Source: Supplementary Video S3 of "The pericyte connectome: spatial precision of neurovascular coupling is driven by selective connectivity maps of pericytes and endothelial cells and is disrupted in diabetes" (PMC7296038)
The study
The authors map how pericytes and endothelial cells of mouse retinal vessels are connected, how signals that change vessel diameter travel along them, and test what streptozotocin (STZ)-induced type 1 diabetes does to these.

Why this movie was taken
It is part of the check of the diabetes model in live animals, paired with a similar movie of a non-diabetic retina. An anaesthetised STZ-treated mouse (diabetic animals: 3-4 months after the last injection, glucose above 300 mg/dL; mouse line for this movie not stated) was filmed through the dilated pupil with a two-photon microscope. Evans Blue, injected into the abdomen 30 min earlier, labels blood plasma (bright in this greyscale, single-panel movie); blood cells are unlabelled and look darker than plasma as they pass. Recordings were made at 116-400 frames per second; the printed label says the movie plays at 1:10 speed. Exact frame rate, scale and vascular layer are not given.

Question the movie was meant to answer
How does blood move through retinal capillaries in a diabetic mouse, judged by blood cells passing per second?

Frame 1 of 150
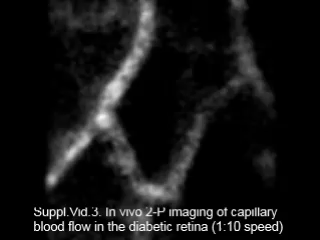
This is a patch of the capillary network that feeds the neurons of a living diabetic mouse retina. Each capillary is an endothelial tube wrapped by pericytes, which are unlabelled here; from other work, pericytes help set capillary diameter, and with it the flow to active neurons. Evans Blue binds albumin, so the signal reports plasma inside the lumen. Red cells, nearly as wide as the capillary, usually squeeze through in single file and exclude the dye, so each passing cell should appear as a moving dark gap between plasma pockets. Counting those gaps per second measures the cell flux that delivers oxygen, which long-standing diabetes may disturb.

At this moment the network is open to plasma: one strongly labelled capillary meets two branches at a junction, and one of these connects through a V-shaped path toward a second, dimmer junction. Along the strongly labelled vessel, plasma is uneven, with a bright pocket at the junction, a dimmer stretch just beyond it and another bright column in the branch to the lower left, probably plasma separated by blood cells. The dimmer connecting path could hold more cells or simply lie out of focus. A single frame cannot show flow direction, speed or whether any segment is stalled.

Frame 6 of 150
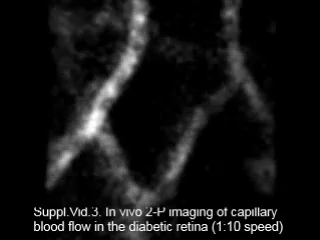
Blood cells and plasma are moving through these diabetic capillaries, because the plasma pattern is rearranged within a few frames, probably tens of milliseconds of real time or less. In the strongly labelled vessel, a cell-sized gap first lies partway along the lower-left branch, with bright plasma ahead of it at the first junction. Next, the gap sits close to the junction, between one and two capillary widths farther on, and the plasma ahead has moved through the junction into the vessel just above. This fits cells coming up the branch into the strongly labelled vessel, although only three positions are sampled.

The dimmer V-shaped path is probably perfused too: plasma brightest at its bend gives way to a bright column in its far limb. The network shifts as a whole, probably with breathing or heartbeat, so altered focus may contribute to the brightness changes. No capillary clearly constricts or dilates.

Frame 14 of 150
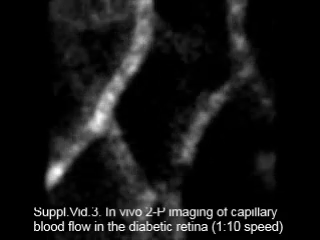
Blood cells are coming up the lower-left branch and through the first junction into the strongly labelled vessel. One dim, cell-sized gap lies at the junction while another sits partway along the branch. That second gap then steps just over one capillary width nearer the junction, and a further gap follows it into the branch. Above the junction a bright plasma pocket moves the same way but faster, more than three widths between images. Each acquired image is shown for two or three movie frames, so brief stillness does not mean a stalled cell.

In the dimmer far limb, plasma separates from the second junction and then reconnects, as a gap near the limb's top moves into the junction. The limb's lower end stays dark, from cells or from lost focus. Plasma now outlines two strands continuing below the bend, so this path may be two limbs meeting deeper vessels there. The tissue moves again, and no lasting change in capillary diameter is evident.

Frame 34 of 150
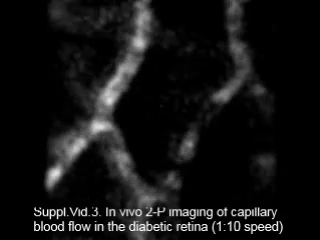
Blood cells are moving from the bend up the dimmer limb toward the second junction. A plasma-free gap starts at the limb's lower end and shifts in small, same-direction steps of roughly half to nearly one capillary width: the plasma column ahead shortens toward the second junction, while plasma from the bend advances behind it. The gap is longer than the capillary is wide, so it probably holds a stretched red cell or a short train. A second gap now follows, leaving an isolated plasma pocket between them. This makes cells a better explanation than lost focus for the earlier dark lower end. A plasma bolus at the bend first widens into the foot of both limbs, as expected if blood arrives there and divides.

Cells move faster in the lower-left branch. A gap can be followed toward the first junction over three images, a little over one width at a time, and plasma above the junction travels up the vessel faster still. Neighbouring capillaries thus carry cells at different speeds.

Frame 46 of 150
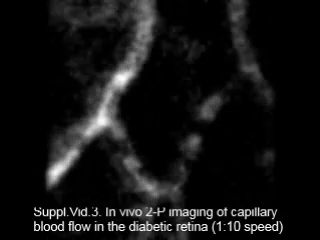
Single-file red-cell transport up the dimmer limb is now easy to follow: two plasma pockets, separated by a cell-sized gap, both advance about three capillary widths toward the second junction. They keep nearly the same spacing, so the cells probably act like plugs that trap plasma between them and travel at its speed. The column ahead shrinks to a stub and then disappears from the limb's mouth, so the leading cell or short train has reached the junction; its exit route cannot be seen. Another gap trails the second pocket, with faint plasma behind it reaching back to the bend. The limb is therefore carrying successive cells without a visible stall.

Cells also keep climbing the lower-left branch: one gap steps from partway along it to the first junction over four images, about one capillary width each time, and another follows. Plasma thins above the first junction at the end, but a cell alongside the plasma explains this as well as pericyte constriction would.

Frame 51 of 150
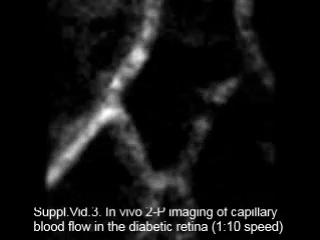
The near limb probably carries blood from the bend toward the first junction, so this junction may gather two streams. A plasma pocket on the bend side of the limb next lies more than two capillary widths closer to the junction, and faint plasma then lines most of the limb behind it. The steps are long compared with the spacing of the pockets, so one pair of images could mismatch them. In the far limb, both pockets edge toward the second junction and plasma trails the second back to the bend, but the tissue drifts the same way, so true advance is perhaps a capillary width or less.

In the strongly labelled vessel, a gap in the lower-left branch moves up to the junction as plasma fills in behind it, with a dim stretch then just above the junction. This supports flow up the branch. The earlier thinning above the junction has already refilled: a passing cell explains that better than pericyte constriction, which usually takes seconds.

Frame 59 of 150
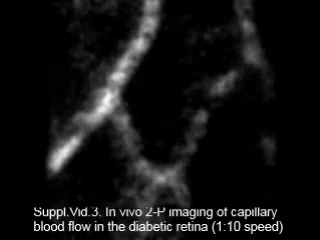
Cells in the dimmer far limb have slowed almost to a halt. Both plasma pockets and the gap between them keep their positions relative to the bend and second junction, and their small upward shift matches the tissue's. After advancing about three capillary widths in the earlier stretch, this is a marked slowdown, although samples are too few and brief to call it a lasting stall. The near limb stays faintly plasma-lined, with no clear new gap entering.

The lower-left branch seems to hesitate as well: a gap first steps more than one width toward the first junction, then keeps its place in the next image. Two separate capillaries pausing together, while the whole tissue is displaced, fits a brief change in pressure better than one obstructed cell, but this is a guess. Plasma still rearranges above the first junction and at the second, where it gathers in the upper arm while the lower arm dims, so flow has not stopped everywhere. No pericyte constriction is visible.

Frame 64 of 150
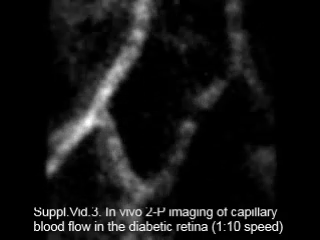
The far limb still holds its cells almost in place: both plasma pockets and the gap between them shift with the bend and the second junction, leaving no advance beyond a fraction of a capillary width. This extends the slowdown without establishing a lasting stall. Plasma meanwhile redistributes to fill the lower arm of the second junction, so blood is probably still moving past the limb's mouth.

The lower-left branch also fails to advance. Its gap next lies about one width farther from the first junction, so the cell has probably slipped back briefly, although a new gap replacing the old one would look similar. Plasma then lines the visible part of the branch as the moving tissue carries its far end out of view. In the vessel above the junction, however, plasma keeps travelling away from it, so the near limb is probably still delivering blood there. That limb shows plasma joined to the first junction and becomes more continuous toward the bend, though changing focus could brighten it too.

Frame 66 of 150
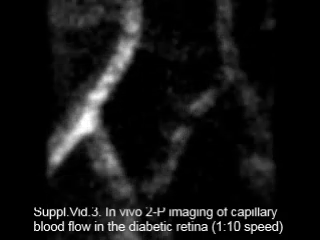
Cells are probably still moving through the near limb while the far limb holds its cells almost in place. A new gap interrupts plasma at the bend, as expected if a cell or short train is arriving there to enter one or both limbs, and plasma lies ahead of it in the middle of the near limb, brightest toward the first junction. There is only one new sample, and a focus change could also break the plasma outline at the bend.

In the far limb, both pockets and the gap between them keep their spacing and their distance from the second junction, extending the slowdown. Plasma in that junction's lower arm now reaches farther downstream or into better focus, so the vessel beside the limb's mouth remains open.

Plasma now fills the first junction more fully, and no gap is in view in the lower-left branch, whose far end has moved out of the field. The near limb's broader outline probably reflects an overlapping strand, since pericyte relaxation is normally much slower.

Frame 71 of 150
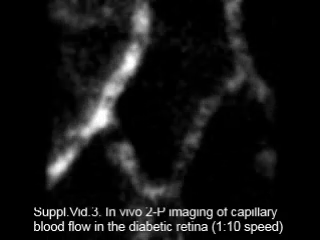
A cell or short train is crossing the near limb from the bend to the first junction. The gap at the bend next lies midway along the limb and then just beside the first junction, covering two and a half to three capillary widths at each step once tissue motion is discounted, while fresh plasma follows into the bend. The first junction is therefore receiving blood from this limb.

Flow through the far limb has resumed, so its slowdown was temporary rather than a lasting stall. The leading plasma pocket edges forward at first, then both pockets advance about two widths toward the second junction over the next images. The first now merges with plasma there as a short stub, and the gap behind it has shrunk to a notch. The cell or short train holding up the column has probably cleared the limb's mouth, or its driving pressure has recovered.

In the lower-left branch a gap reappears on the way to the junction, so cells are probably entering there again too.

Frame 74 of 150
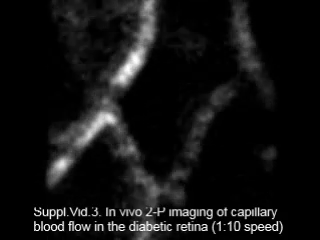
The cell or short train that crossed the near limb has probably passed through the first junction and up the strongly labelled vessel. Its gap lay beside the junction; now plasma has closed that place and a new dim stretch of similar size lies just above the junction, about four capillary widths farther along. Plasma from the lower-left branch fills the junction behind it and meets plasma in the near limb. The junction thus appears to be a confluence, where two capillaries empty into one. A passing cell is likelier than pericyte constriction, and refilling would confirm it.

Cells also continue up the far limb, and the one trailing the leading plasma pocket has probably reached the second junction. The plasma stub at the limb's mouth has gone, a gap takes its place, and the next pocket has advanced modestly. This supports resumed flow, though there is only one new sample. The strand below the bend is clearer, but tissue movement could simply have brought it into focus, and its flow direction cannot be read.

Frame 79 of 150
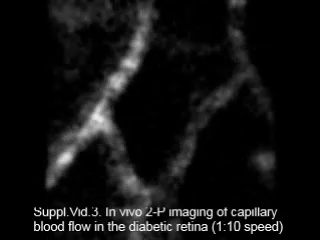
The gap above the first junction travels on up the strongly labelled vessel, about four capillary widths farther in the next image, and plasma refills the place it left. This shows a passing cell or short train rather than pericyte constriction, and shows that the vessel carries blood away from the junction. New gaps meanwhile come up the lower-left branch.

In the near limb, a compact plasma pocket appears midway, and plasma then lies nearer the bend with a gap ahead of it. Since cells in this limb cover almost three widths between images, the later plasma is probably a new arrival from the bend and not the same pocket stepping back.

Cells keep threading the far limb, and the one at its mouth has probably cleared: plasma now runs up the limb into the second junction, where there had been a gap. A gap then appears at the limb's foot, perhaps another cell entering, though defocus could also darken it. Gaps in the second junction's upper arm also change place, but too fast to assign a direction.

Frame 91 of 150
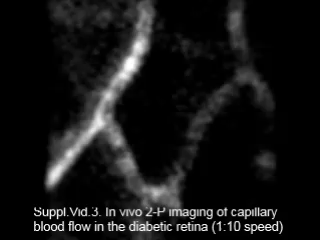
The lower-left branch is feeding the strongly labelled vessel, because one plasma bolus can be followed through the first junction. Plasma starts at the branch's far end behind a cell-sized gap, fills the branch toward the junction, brightens the junction itself, then forms a long column above it whose brightest part ends farther up. In the near limb, a plasma pocket steps more than two capillary widths from the bend side toward the same junction, so the two capillaries appear to join there. Plasma moves faster above the junction than in either of them, as expected where two streams merge into a tube of similar width. The branch stays plasma-filled for several samples, probably reflecting uneven spacing of arriving cells.

In the connecting path, plasma collects at the bend behind a gap at the far limb's foot, then extends into that foot while the dim stretch lies higher. A cell or short train is advancing up the limb, more slowly than the bolus. No lasting change in capillary diameter is evident.

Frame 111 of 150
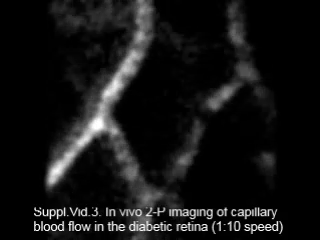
Cells are travelling up the far limb in a continuous, gradually quickening stream. After plasma spans the bend, a gap cuts off a pocket at the limb's foot, and I can follow this pocket's sharp trailing edge toward the second junction for about five capillary widths. It advances in every new image, by a little under one width at first and about one and a half widths by the end, far beyond the tissue's drift. The sharp edge probably marks the front of a red cell pushing plasma ahead of it. New plasma follows behind, with another gap now near the bend, so cells keep arriving. The faster pace may reflect rising driving pressure or less resistance at the branch point; no pericyte constriction is evident.

In the lower-left branch, a gap steps up to the first junction as the bright plasma above the junction shifts farther up that vessel. This again supports flow up the branch and away from the junction.

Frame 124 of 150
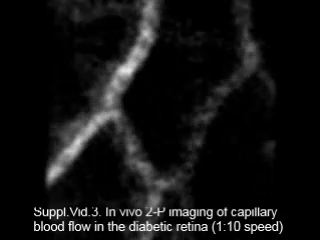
Blood cells are passing from the lower-left branch through the first junction and up the strongly labelled vessel. The branch is plasma-filled at first, then a faint dim stretch appears along it. A clear gap follows nearer the junction, and finally plasma refills the branch while the dim stretch lies just above the junction. Each step is about two capillary widths, somewhat longer than earlier in the movie. Plasma in the branch now also joins plasma in the near limb at the junction, which shows both are open there.

In the far limb, the plasma stub tracked earlier shrinks into the second junction. The limb's mouth dims, then plasma reconnects there, so a following cell or short train has probably cleared. Faint, grainy plasma then lines the path from bend to junction without sharp gaps. Fewer cells may be entering, or faster cells may be blurring into plasma; altered focus could contribute, so this stretch gives no reliable cell count. No stall or lasting constriction is evident.

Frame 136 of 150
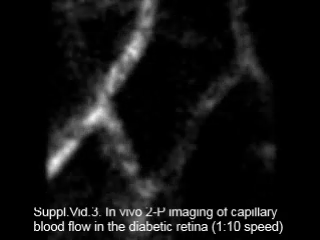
Red cells are most likely entering by the lower-left branch and leaving up the strongly labelled vessel, because one gap can now be followed over a short step. A cell-sized gap lies partway along the branch, between a bright plasma pocket at its far end and a plasma bolus at the first junction. The gap next sits just below the junction, one to two capillary widths farther on, with the pocket extending behind it; the junction has barely moved. Plasma then refills the branch and a pocket appears above the junction. Finally a fresh gap occupies the branch, so cells keep arriving. Later links are less certain, since fast cells may pass between samples.

Around the connecting path, plasma stays faint and grainy, with weak breaks near the bend and partway up the far limb. Cells probably still pass, but drift and weak signal prevent following or counting them. The brief narrowings at the first junction come and go as plasma rearranges, favouring passing cells over pericyte constriction.

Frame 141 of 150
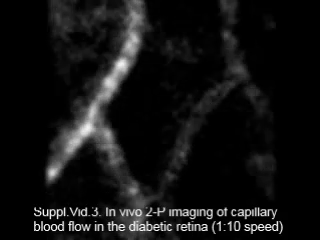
Two streams probably keep meeting at the first junction and leaving up the strongly labelled vessel. The gap in the lower-left branch moves through the junction: plasma then fills the branch and a bright column lies above the junction. A plasma bolus next occupies the junction, with a narrowed stretch above it where that cell probably now lies, and a new partial gap near the branch's far end marks another cell arriving. In the near limb, a gap on the bend side is followed by one just beyond the junction, between two and three capillary widths closer to it, as expected if a cell is arriving from the bend. A later dim segment farther along the limb may be the next cell. Only two new samples are available, so these matches are probable at best.

Faint plasma now lines the far limb almost continuously and connects thinly to the bend, so the path remains open, although better focus could contribute. At the second junction, a dim stretch below an upper-arm pocket refills, favouring a passing cell over pericyte constriction.

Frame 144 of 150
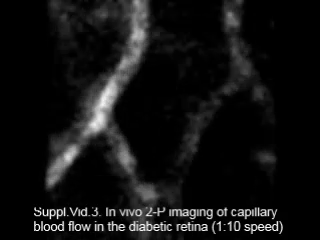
Red cells keep entering through the lower-left branch and passing up through the first junction. The partial gap near the branch's far end is replaced by a clearer gap just below the junction, between one and two capillary widths farther on once tissue motion is discounted, and the plasma pocket behind it has lengthened to follow. This again fits upward flow, though it rests on a single new sample. The narrow plasma waist above the junction has filled out into a broad bright column, so a passing cell explains it better than pericyte constriction.

In the near limb, plasma that lay toward the bend has probably moved about two widths closer to the first junction, with a dim, probably cell-filled stretch behind it and more plasma collecting at the bend to follow. The far limb shows only grainy plasma with a break at its foot, either an entering cell or lost focus, so its flow cannot be judged here.

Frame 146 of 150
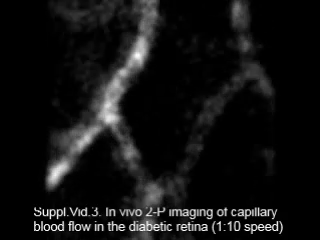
Red cells continue up from the lower-left branch into the strongly labelled vessel. The gap just below the first junction has moved on and plasma fills the branch, with a duller stretch at and above the junction that is probably that cell. Farther up, the bright plasma column has advanced between three and four capillary widths beyond the tissue's drift. This fits upward flow, and again shows faster movement above the junction than in the branch, where the gap moved about one width.

The near limb dims and its plasma has no clear match with the last sample, so a different pocket may now occupy it, and flow there cannot be judged. Faint plasma now bridges the bend and lines the far limb to the second junction, so the path is open; the break at its foot was a passing cell or lost focus. At the second junction, plasma rejoins the lower arm while small gaps appear in the upper arm, probably cells passing through.

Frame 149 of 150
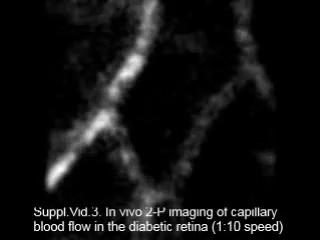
Cells keep moving up through the first junction to the end. The dim stretch at the junction now forms a clear cell-sized gap just above it, between one and two capillary widths farther on. Plasma fills the upper part of the lower-left branch behind it as a bolus reaching the junction, and a new dim break has moved up from the branch's far end, so another cell follows. Above the junction, the plasma pattern has shifted by more than three widths in the same direction. The branch therefore still feeds the strongly labelled vessel, as in the earlier sequences.

In the near limb, plasma dims beside the first junction while the pocket barely moves, so cell flux there is unresolved in this last step. Faint plasma still lines the far limb, with a small pocket at its foot, so that path remains open. The narrowing above the junction appeared in one sample, favouring a passing cell over pericyte constriction.

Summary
Endothelial tubes barely wider than red cells carry blood through this retinal network. Red cells exclude Evans Blue, so they appear as gaps between plasma pockets. Only 60 of the 150 frames are distinct images. If the file plays at 30 frames per second, the 1:10 label puts them about 8 milliseconds apart and the movie at about half a second of real time.

The first junction is a confluence. Gaps climb the lower-left branch into the strongly labelled vessel throughout (clear in frames 4-49 and 119-149). The near limb also empties into it: one gap passed from the bend along the near limb, through the junction and up the strongly labelled vessel (66-76). Typical steps per image are one to two capillary widths in the branch, nearly three in the near limb and more than three above the junction, as expected where streams merge.

The far limb runs from the bend to the second junction and is slower. Cells advanced by about half a width per image (frames 9-46), nearly halted (51-66), resumed by 71, then quickened smoothly to about one and a half widths (96-114). From 124 on, grainy plasma prevented counting. No lasting stall, constriction or dilation was visible. Brief narrowings refilled, favouring passing cells over pericyte contraction.

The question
The movie answers this partly. Blood cells moved through these diabetic capillaries in single file or short trains, at speeds that differed several-fold between neighbours and varied within one limb.

Cells per second can only be bounded. I can follow at least five gaps up the far limb and about a dozen up the branch, roughly 10 and 25 per second if the timing above is right. These are minimum values, because touching cells merge into one gap. Other work found about 100 cells per second on average in both normal and hyperglycaemic Akita mice, using fast line scans (PMC8842443).

In the paired non-diabetic movie, plasma in the four segments I could follow moved about two to three and a half widths per image. The near limb and strongly labelled vessel here match that, the branch is often a little slower and the far limb usually well below it. One field per condition, with unknown scale and timing, cannot show whether diabetes changed flux. Line scans across each vessel, in several animals per group, would.

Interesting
1. The far limb and probably the lower-left branch paused together (frames 54-66), while plasma above the first junction kept moving. The branch gap even seemed to slip back about one width. The tissue was displaced at that time, so a pressure change may have slowed both. But a similar displacement in frames 124-136 did not stop the branch. The far-limb pause is fairly certain, the shared cause a guess. Recording heartbeat and breathing with both vessels would test it.

2. Blood at the bend enters two unequal limbs: the near limb carries plasma several times faster than the far limb. In mouse cortex, red cells tend to even out velocities where one capillary divides, and velocities differ more where two join (PMC6750893). A narrower or longer far route, or two separate strands feeding the bend, could explain the inequality here. The speed difference is well supported, its cause is not. A depth stack and labelled red cells counted in every arm would test it.

3. A faint haze lies beside the lower-left branch throughout and does not clearly build up. It could be leaked albumin-bound dye, but half a second is too short to see leakage, and an out-of-focus vessel is more likely. Depth stacks and dye build-up over minutes, compared with controls, would decide.

